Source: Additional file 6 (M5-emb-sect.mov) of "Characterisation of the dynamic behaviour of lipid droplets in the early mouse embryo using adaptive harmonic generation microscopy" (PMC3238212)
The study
The authors build a label-free laser scanning microscope with adaptive optics, use it to image living early mouse embryos in culture, and examine lipid droplets, the role of the cytoskeleton in their behaviour, and the effect of imaging on embryo viability.

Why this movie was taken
It is part of the basic time-lapse description of unperturbed embryos. A CD1 mouse embryo, unstained and without inhibitor, is filmed from the compacted morula stage. Grey is third harmonic generation (THG), which arises at interfaces and optical inhomogeneities; lipid droplets are a known major source in cells. Magenta is second harmonic generation (SHG), produced by ordered structures such as spindle microtubules. Single panel showing optical sections; the companion file 5 shows the same embryo as a projection. The movie opens with a text card. Images every 20 min according to the caption, with a printed clock reaching 13h:40m. Scale bar 20 µm.

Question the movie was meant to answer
How do the size, number and position of the THG-bright bodies, and the form of the embryo, change or stay the same over these hours?

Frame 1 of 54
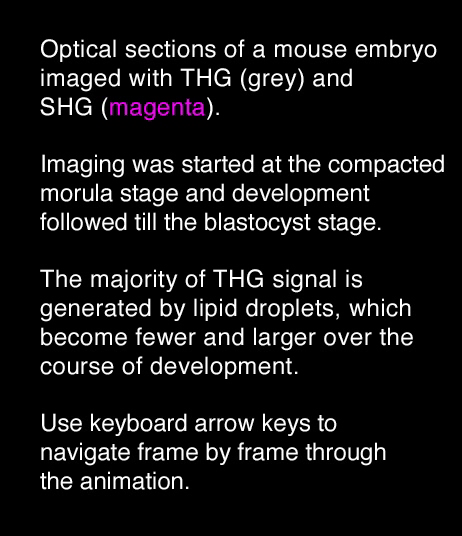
The compacted mouse morula is a ball of roughly 8 to 32 blastomeres, pressed together by E-cadherin adhesion and cortical actomyosin tension inside the zona pellucida. In embryos generally, outer cells become polarised and form trophectoderm, a sealed epithelium that pumps sodium and draws in water, while enclosed cells give rise to the inner cell mass. Fluid collecting between the cells then opens the blastocoel and makes the blastocyst.

Each blastomere also carries lipid droplets, neutral-lipid cores wrapped in a phospholipid monolayer and proteins, inherited largely from the oocyte. They store fatty acids for energy and membrane synthesis. Their lipid–water boundary generates strong THG without any stain, while ordered microtubules in a mitotic spindle can give SHG, so divisions may be caught in the same sections.

The experiment asks whether droplets change in size, number and position as the unperturbed embryo develops. Fewer, larger droplets could arise by fusion, by lipid transfer between droplets, or by consumption of small ones; clustering below the optical resolution could look similar.

No embryo is visible yet: this opening card states that imaging runs from compacted morula to blastocyst and that droplets become fewer and larger, claims the coming frames must support.

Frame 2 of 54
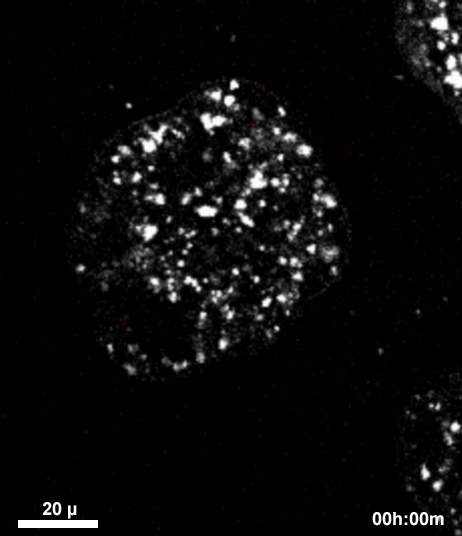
At the start of the clock the embryo is a solid, compacted mass about 67 by 77 µm across. Its blastomeres are flattened together so that cell borders are hard to trace, with only shallow bulges at the rim, and no obvious blastocoel interrupts this section.

Its lipid store is finely divided. On the order of a hundred THG-bright bodies, most probably lipid droplets, are spread through both outer and deeper cytoplasm. Most are about 1–2 µm, but some irregular ones reach 4–5 µm. Those lumpy shapes suggest several droplets touching, perhaps held together by the cytoskeleton, rather than single fused spheres, which surface tension would round up. So some grouping already exists at time zero.

The rounded droplet-poor area near the upper left is probably a nucleus, which excludes droplets, although a small fluid pocket could look similar. The one at the lower left is about 20 µm across, too big for an ordinary interphase nucleus, and holds a very faint SHG speck at one edge. It is possibly a mitotic cell whose spindle region excludes droplets, though no spindle can be outlined. Parts of neighbouring embryos carry similar bodies.

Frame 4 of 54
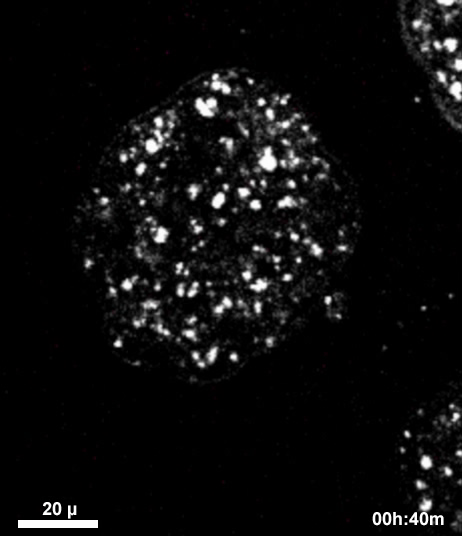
The embryo remains a solid morula with no obvious blastocoel, but a peripheral blastomere may have divided. The large droplet-poor area at the lower left persists through 20 min and is full of droplets by 40 min, when the margin there shows two shallow bulges. At 20 min two very faint SHG groups lie on opposite sides of that area, about 17 µm apart, and both are gone by 40 min. A spindle breaking down, with droplets returning to the space it had cleared, would produce this sequence, although the signals are too weak to show a spindle's outline and rotation or a focal shift could also explain the change.

Elsewhere, droplet groups mostly hold together while being rearranged. The clump near the upper margin keeps separate lobes as it changes shape, which favours tethered droplets over rapid fusion. The large body nearer the upper right becomes rounder and more compact, as fusion or tighter packing would produce. One optical section cannot yet establish a fall in droplet number.

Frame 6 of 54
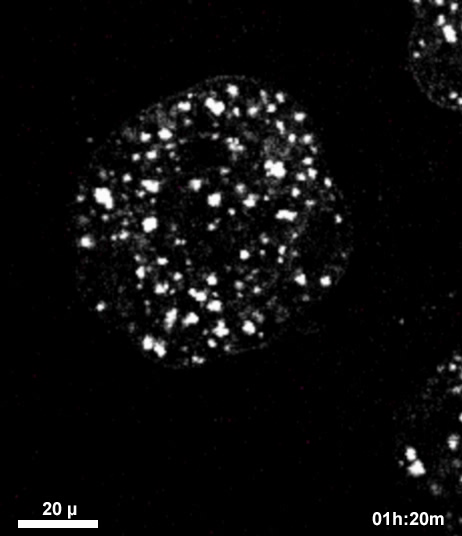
The embryo rounds up over these 40 minutes as its lower blastomeres settle back into the compacted mass. A notch still separates their bulges at 1 h, and by 1 h 20 min the margin is nearly smooth. Adhesion and cortical tension restored after a division would do this, as would rotation of a bulging cell out of the section, so the earlier division remains unproven. No spindle SHG is convincing here, and no blastocoel has opened.

The large body at the upper right, which had looked rounded and compact, is lobed again. That weakens my suggestion of fusion and favours droplets held together in a cluster. In the lower cells small droplets now look gathered into lumpy bodies of about 2–4 µm, but a large body near the left margin entered between 40 min and 1 h, showing how easily focus changes the count. A droplet-poor zone in the upper half, bordered by small droplets, persists and is probably a nucleus. The small body beside the lower right rim, possibly a polar body, has left the plane.

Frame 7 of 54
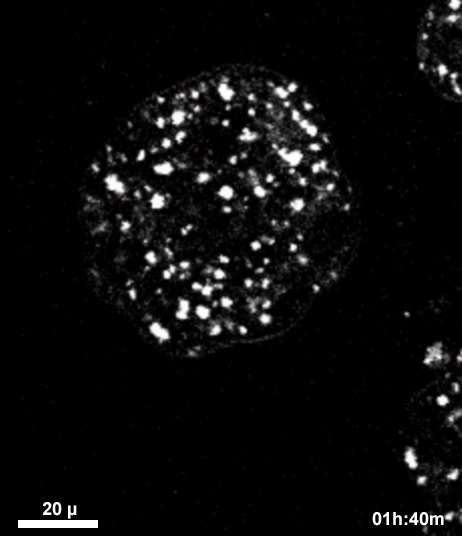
The blastomeres largely hold their lipid stores in place over these 20 minutes. The whole embryo shifts by a few micrometres, as does the neighbour above it, so most of this is probably drift. Within that shift, the large THG bodies in the centre, near the left margin and at the upper right can each be matched to their earlier selves in nearly the same arrangement. Such retained positions suggest droplets confined by the cytoskeleton and crowded cytoplasm rather than mixing freely.

Change is local. Two bodies touching at the lower left rim now form a single elongated one, and an elongated body right of centre has become more compact. Both fit tighter packing or the start of fusion, but a droplet pair tilting relative to the section would look the same, and the upper-right cluster stays lobed.

The embryo remains about 70 µm wide, with no spindle SHG. The droplet-poor areas at its centre and right flank still hold no clearly bounded cavity.

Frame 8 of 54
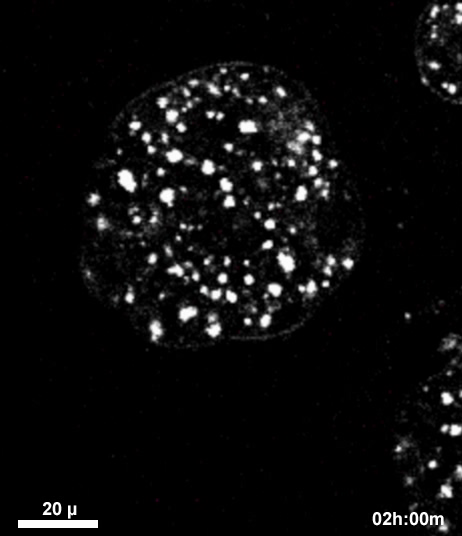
The embryo's lipid store probably changes little over these 20 minutes; instead, the section now cuts it at a slightly different level. The large clump at the upper margin and the lobed upper-right cluster are lost, while a 4–5 µm body and several smaller ones appear in the lower right. Both neighbouring embryos change their droplet patterns too, so a focal shift explains this better than droplets forming and dispersing.

The large bodies in the left and centre remain recognisable, displaced together, which still fits droplets held in place within each blastomere. The irregular upper-central body has become compact and flat-sided, and the smaller of two central bodies looks larger, but tilt or focus could do either, and the two stay separate.

Shallow indentations in the outline suggest that individual outer blastomeres bulge slightly, though the embryo remains compacted. No spindle SHG or bounded cavity is evident.

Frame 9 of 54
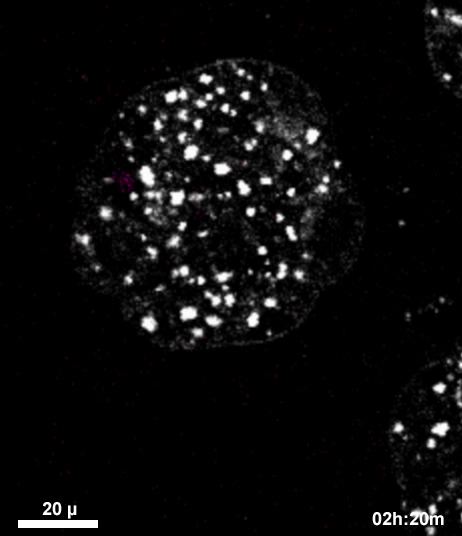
A blastomere on the embryo's left flank is probably in mitosis. A compact SHG patch about 5 µm across has appeared in a droplet-poor area just inside that flank, where none was seen 20 minutes earlier. It is most likely a spindle, whose aligned microtubules give SHG, and this is the first convincing one in the series. Its poles cannot be resolved, so its stage is uncertain. The whole-embryo projection shows no such patch at 2 h either, so the spindle probably assembled in this interval rather than merely entering the section. The projection also shows a second SHG body about 6 µm long near the middle of the embryo, barely touched by this section, so two cells may be dividing together. The large THG body lies beside the left patch rather than in it, as expected if a spindle excludes droplets.

Bodies in the upper and central cells shift about 3–5 µm away from that flank, while several near the lower margin barely move. A rounding mitotic cell could push its neighbours this way, but slight rotation could too. The central pair has moved apart, arguing against imminent fusion. No bounded cavity is visible.

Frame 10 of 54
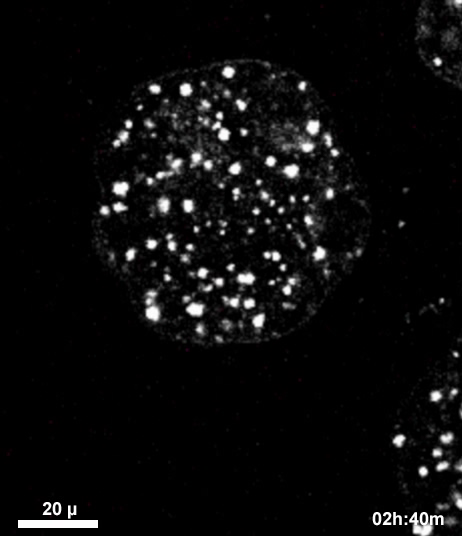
The spindle of the left-flank blastomere has left this section, but its mitosis may not be over. The SHG patch is gone here and THG bodies now occupy that region, yet the whole-embryo projection still shows a compact SHG patch about 5 by 3 µm at that flank, close to the margin. The spindle has therefore moved or turned out of the plane, or has narrowed into a late midzone, rather than simply disassembling. No cleavage furrow or pair of daughter cells is visible, so division is not shown.

The same flank has drawn in by about 5 µm, roughly half of it because the whole embryo has drifted, and the embryo is rounder. A rounded cell being pulled back into the compacted mass would do the rest, as would slight rotation.

Droplets in the lower cells keep a recognisable arrangement, whereas those in the upper, left and central cells are hard to match. Both neighbouring embryos' patterns also changed, so a focal shift contributes. The many small bodies now right of centre therefore need not be new droplets. The largest remain about 4–5 µm, giving no evidence yet of net coalescence, and no clearly bounded cavity is visible.

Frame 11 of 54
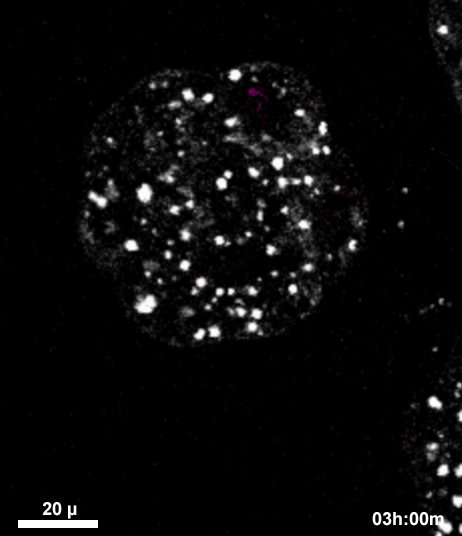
A blastomere at the upper right is probably in mitosis. A small SHG patch, about 4–5 µm long with a faint extension deeper into the cell, now lies in a droplet-poor area roughly 15 µm across, with THG bodies around its edge. This fits a spindle excluding droplets, though its poles and orientation cannot be read. The cell bulges between a notch at the upper margin and another on the right flank, as expected when a mitotic cell rounds up and its cortex stiffens.

The left flank also bulges again by 3–4 µm, so its earlier drawing-in was not lasting recompaction. Daughter cells settling, or a shifted section, could explain this.

Near the lower left rim, a large body and the smaller ones above it now form one lumpy mass of about 5–6 µm. Its lobes indicate clustering rather than completed fusion. A large body beside it has dimmed, probably by leaving focus, so the sparser droplets do not establish a loss. No bounded cavity is visible.

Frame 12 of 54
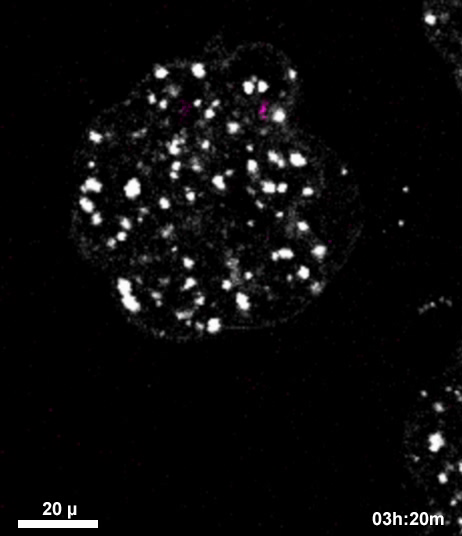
The blastomere at the upper right may be dividing. Its bulge has become a distinct lobe about 17 µm across, set off by a deeper notch on its right side. THG bodies now occupy the space that was droplet-poor, and a brighter SHG patch about 4–5 µm long sits near the lobe's base. This could be a late spindle between separating daughters, with droplets re-entering as it shrinks, but a spindle seen at a new level would look similar, and no complete furrow is visible.

A fainter SHG patch has appeared about 20 µm away in the upper cells. With droplets between the two, it is more likely a second cell's spindle than the other half of the first, hinting at loosely synchronised divisions.

The lumpy mass at the lower left is now two touching bodies spanning about 9 µm, supporting clustering over fusion. Other bodies look larger, but changed neighbouring embryos make focus a likely contributor. No bounded cavity is visible.

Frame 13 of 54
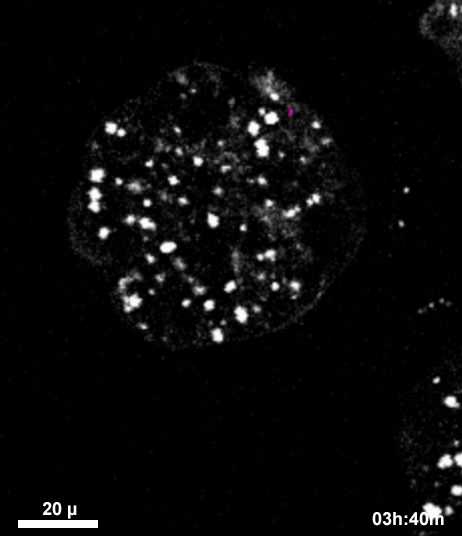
The dividing blastomere at the upper right has probably finished or nearly finished mitosis. Its distinct lobe is gone and the right-hand notch has smoothed out, as expected when daughters relax and adhere again. The SHG patch has shrunk to about 3 µm and lies some 6–7 µm away, nearer the rim, with THG bodies crowded on its inner side. This could be the microtubule bundle left between daughters late in cytokinesis, although a spindle grazed by the section would look similar, and no pair of daughters can be traced.

Other cells are still dividing outside this plane. The second, fainter SHG patch in the upper cells has left the section, leaving a droplet-poor area about 15 µm across beneath a gently bulging margin, but the whole-embryo projection still shows weak SHG there. It also shows a straight SHG rod about 16 µm long and 3 µm wide in mid-embryo, as an elongated spindle or a microtubule bundle between separating daughters would give.

The touching bodies at the lower left now appear as an irregular group with smaller pieces, again favouring clustering over fusion. Both neighbours' patterns changed too, so focus contributes and droplet loss is not established. No bounded cavity is visible.

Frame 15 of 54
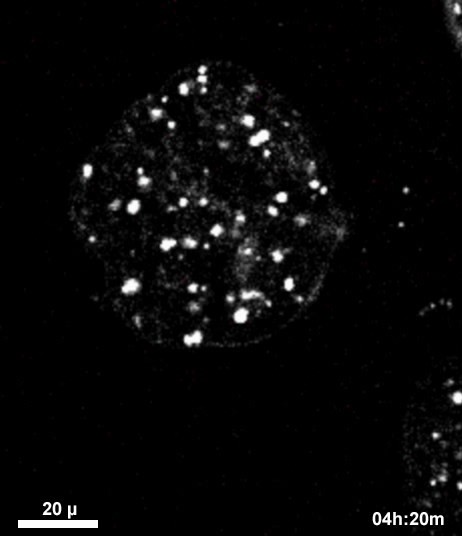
Mitosis continues in the upper cells over these 40 minutes, mostly beyond this section. The small SHG remnant at the upper right is gone by 4 h, as microtubules disassembling after division would leave it, but a faint SHG streak lies among the upper cells at 4 h. The whole-embryo projection shows it as the edge of a strong SHG body about 10 µm long at 4 h and 9 µm at 4 h 20 min, probably a spindle lying at another depth. The long mid-embryo SHG rod in the projection shortens to about 5 µm by 4 h, as a midzone bundle would when compacted during cytokinesis.

A cell on the right flank may divide too. At 4 h it bulges around a rounded, droplet-poor area about 15 µm across that contains a faint SHG spot and is edged by hazy THG. By 4 h 20 min that area is no longer distinct and the flank has drawn in by about 4 µm to an angular outline. A mitotic cell relaxing would do this, though a nucleus leaving the plane is possible. No lasting blastocoel has opened.

The lower left group, broken into small bodies at 4 h, gives way to one compact body of 4–5 µm, while a two-lobed body remains at the upper right. Fewer droplets are visible, about 45 against 55 at 3 h 40 min. Neighbouring embryos change too, so refocusing contributes and net fusion is unproven.

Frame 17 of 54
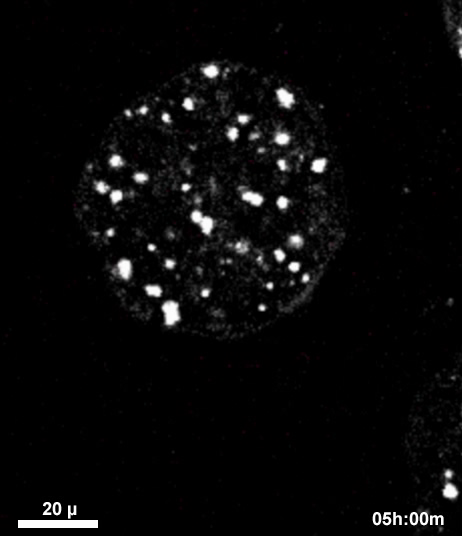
The embryo's outer cells settle into a smoother, more compact outline. The pointed right flank retracts by 4 h 40 min, and the flattened lower margin and shallow lower-left notch become rounder. Adhesion and cortical tension pulling bulging cells flush would do this, although a new section level could too. With no spindle SHG, I cannot tie it to a division.

Groups of THG bodies in the cells of the left flank and lower right keep recognisable layouts from 4 h 40 min to 5 h, with shifts of only a few micrometres, which again fits cytoplasmic confinement. Other droplets associate: two near the centre, separate at 4 h 40 min, now seem to touch but keep distinct lobes. That suggests clustering before any fusion. A blocky body about 4 by 6 µm has come into view at the lower left rim, possibly another group.

Many small bodies visible beneath the upper margin at 4 h 40 min are gone by 5 h. The lower neighbour's pattern changed too, so focus may explain this rather than absorption into larger droplets. No bounded cavity has opened.

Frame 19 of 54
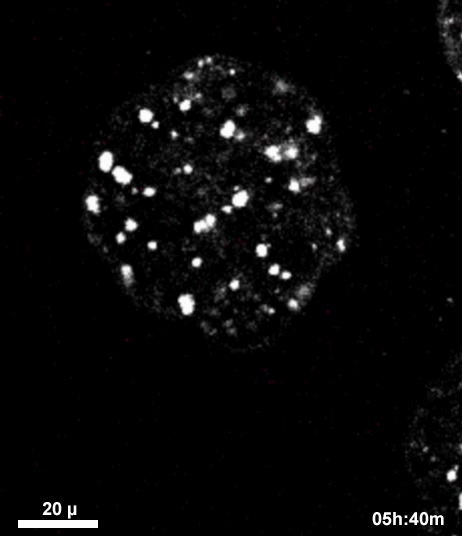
A lower blastomere, or a pair of sister cells, probably passed through mitosis. At 5 h 20 min its cytoplasm is droplet-poor over about 15–20 µm and holds faint SHG specks spread over about 5 µm, a weak hint of a spindle. By 5 h 40 min the specks have left this section, dim THG bodies occupy the area, and the margin bulges as a broad lobe between two notches. At that time the whole-embryo projection shows a bright SHG body about 5 by 3 µm in the lower cells, close to this lobe, as the midzone of a cell late in division would give, at another depth. No furrow is visible, so separated daughters are not shown.

The blocky body at the lower left rim vanishes at 5 h 20 min and returns much the same, so its disappearance was probably a focus effect rather than droplet loss. The touching central pair also blurs and returns, turned but still two-lobed, suggesting droplets can stay clustered for 40 min without fusing. Two touching bodies up to 5 µm long now lie in the left flank, where several smaller ones lay at 5 h; clustering or fusion is possible. No bounded cavity has opened.

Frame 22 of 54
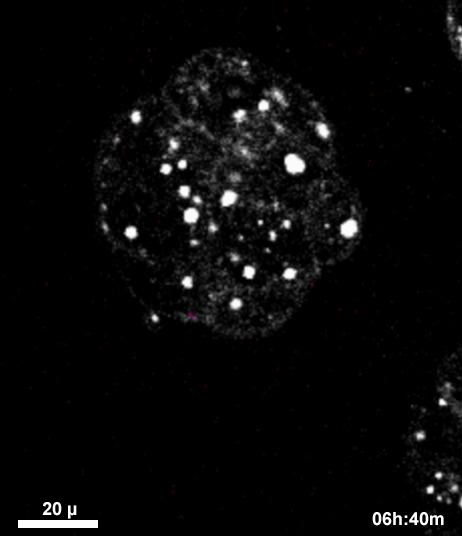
Lipid droplets at the upper right give the strongest candidate for fusion so far. Two adjoining bodies at 5 h 40 min give way to one elongated body by 6 h 20 min and to a compact one about 5 µm across at 6 h 40 min. A slight lobe remains, so tight packing or tilt is still possible. The central pair also gives way to a round 4 µm body, but a smaller one lies beside it, so those two may have separated rather than fused.

Droplet number is now clearly lower. This section holds about 30 bodies against about 85 at the start, and their typical diameter has risen from about 1.3 to 2.1 µm. The whole-embryo projection falls too, from about 150 resolved bodies to 95, so focus alone cannot explain it. In other mouse embryos small droplets cluster and then fuse between morula and cavitation, with total number declining (PMC9256688), which fits.

Outer blastomeres meanwhile bulge at the top, right flank and bottom, with notches between them, as rounding or recently divided cells would. An SHG patch about 3 µm long sits in the lower left notch. The projection shows a brighter SHG body near there at 6 h, so this is perhaps the remnant of that late spindle or midzone, though no cleavage is visible. The left flank has a broad droplet-poor area, but no bounded cavity has opened.

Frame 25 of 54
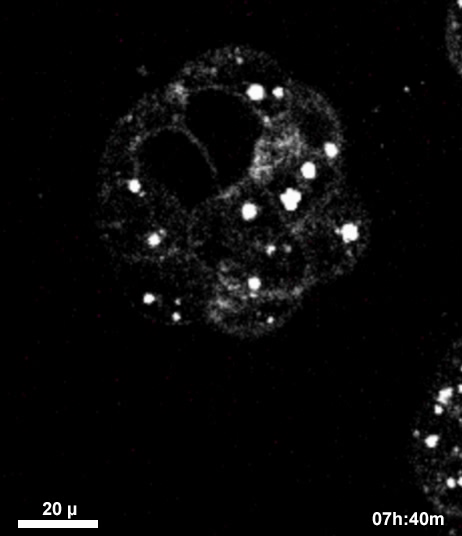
The embryo has begun to cavitate. The section is still solid at 7 h, holds a dark pocket about 10 by 6 µm among the upper cells at 7 h 20 min, and at 7 h 40 min shows two sharply bounded spaces, each about 12 by 20 µm or slightly more, as empty of THG as the medium. In mouse embryos generally, sodium pumping by sealed outer cells draws water inward, and many small lumens between cells coarsen into one blastocoel (PMC8445475). The thin septum between the spaces has a free end in this plane, with a narrow opening below it, so it may be a cell border or process giving way, though intracellular vacuoles remain possible. Because the embryo stays about 70 µm wide, fluid is so far mostly displacing cells, and focus may exaggerate the speed.

Central and upper-right droplets shift some 6–9 µm, but about half or more of this happens by 7 h, before any pocket is visible, and the upper-right body hardly moves as the spaces enlarge. Slight rotation of the cells, or fluid still out of this plane, is therefore likelier than simple pushing by these two spaces. The compact upper-right body, my best fusion candidate, is now clearly multilobed, so it was more likely a tight cluster. Fewer bodies are visible, partly because cavities now occupy the section. The SHG patch persists to 7 h and is gone by 7 h 20 min.

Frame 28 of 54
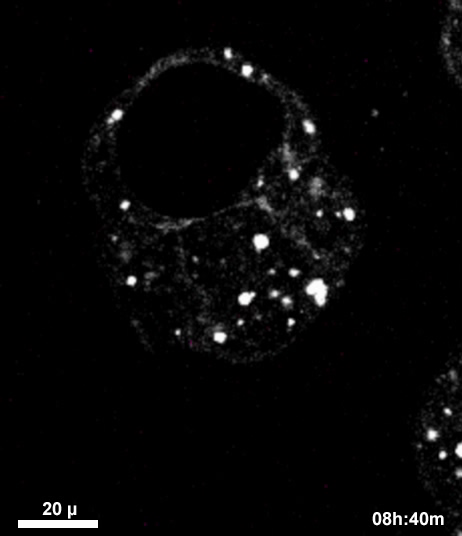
The embryo has become an early blastocyst. Its two fluid spaces are separate in this section at 8 h, when a thicker band of cytoplasm lies between them, and a single larger cavity remains by 8 h 20 min. Its sectional area roughly matches their sum, which would fit lumens merging. But it mainly enlarges the upper space, while cells now fill about two thirds of the place the smaller one occupied. Growth of the upper space alone, at a similar pace before and after, could account for it. The smaller one may instead have drained into the larger, as neighbouring lumens do in other mouse embryos (PMC8445475), or left the plane.

The blastocoel then widens to about 44 by 35 µm by 8 h 40 min. Continued ion and water transport by a sealed outer epithelium probably drives this. The embryo lengthens by about 6–8 µm, while cells over the cavity thin from about 7–10 to 3–4 µm, so they stretch as mural trophectoderm. The remaining cells gather opposite, where the inner cell mass should lie.

A few droplets persist in the thin wall, but most now lie in the cell mass. A new 5–7 µm body there is lobed, suggesting clustering; neighbouring embryos' changed patterns leave fusion unproven.

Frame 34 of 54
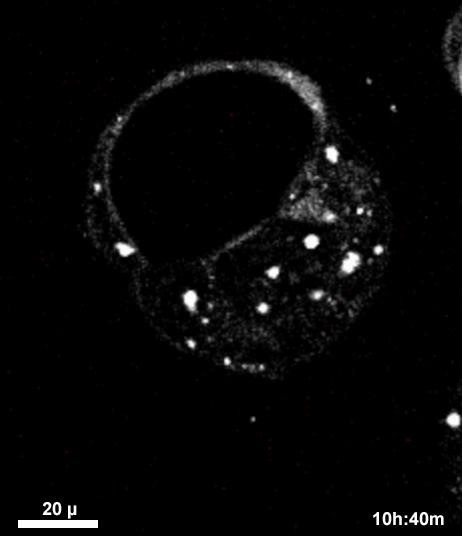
The blastocoel keeps expanding, but unevenly: in this section its long axis grows from about 44 to 51 µm by 9 h 40 min and then only to about 54 µm by 10 h 40 min, its area rising by some 40% in the first hour and 7% in the second. Ion-driven water entry probably continues, met by rising wall tension or leakage through junctions, although a drifting section could also hide growth. No collapse is seen.

The embryo gains only a few micrometres, so mural trophectoderm still accommodates the fluid mainly by stretching, staying about 3–4 µm thick at the top. It stays thicker where it meets the cell mass at the upper right and over a bulge on the left flank, which may hold a nucleus. The cell mass protrudes beyond shallow notches at both junctions.

Most large droplets in the upper wall are gone by 9 h 20 min, perhaps carried aside as it stretches or lost from the plane. In the cell mass, two bodies separate at 10 h 20 min are replaced by one elongated body at 10 h 40 min, consistent with early fusion, clustering or tilt. No convincing spindle SHG appears.

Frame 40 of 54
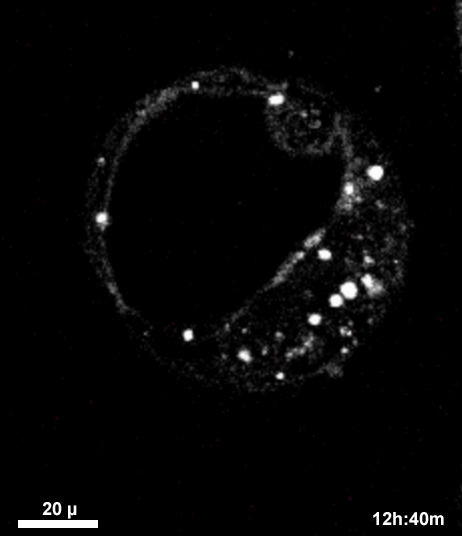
The blastocoel resumes expanding after its near-plateau, now at the expense of the cell mass's depth. Its sectional area rises by almost half by 12 h, its long axis reaching about 65 µm, up from about 54, while the embryo gains only a few micrometres and becomes rounder. By 12 h 40 min it has eased to about 62 µm, with a cell bulging into it. By 11 h 40 min the junctional notches are nearly gone. The cell mass flattens into a crescent, its depth in section falling from about 35 to 28 µm. Fluid pressure spreading the inner cells along the wall would explain this, though a tilted section could exaggerate it.

A rounded, droplet-bearing profile, about 18 µm across, protrudes into the cavity from the upper right wall at 12 h 40 min; a droplet in faint haze lay nearby at 12 h 20 min. It is probably a mural trophectoderm cell rounding inward or entering the plane. This section shows no spindle SHG, but the whole-embryo projection has two weak SHG spots about 13 µm apart in that part of the embryo at 12 h 20 min, so mitosis is possible.

In the cell mass, a lobed droplet mass at 12 h resolves into distinct bodies by 12 h 40 min, favouring reversible clustering. The two touching bodies near the upper right junction at 12 h 20 min become one round body, a fusion candidate unless the pair has turned end-on or one left focus.

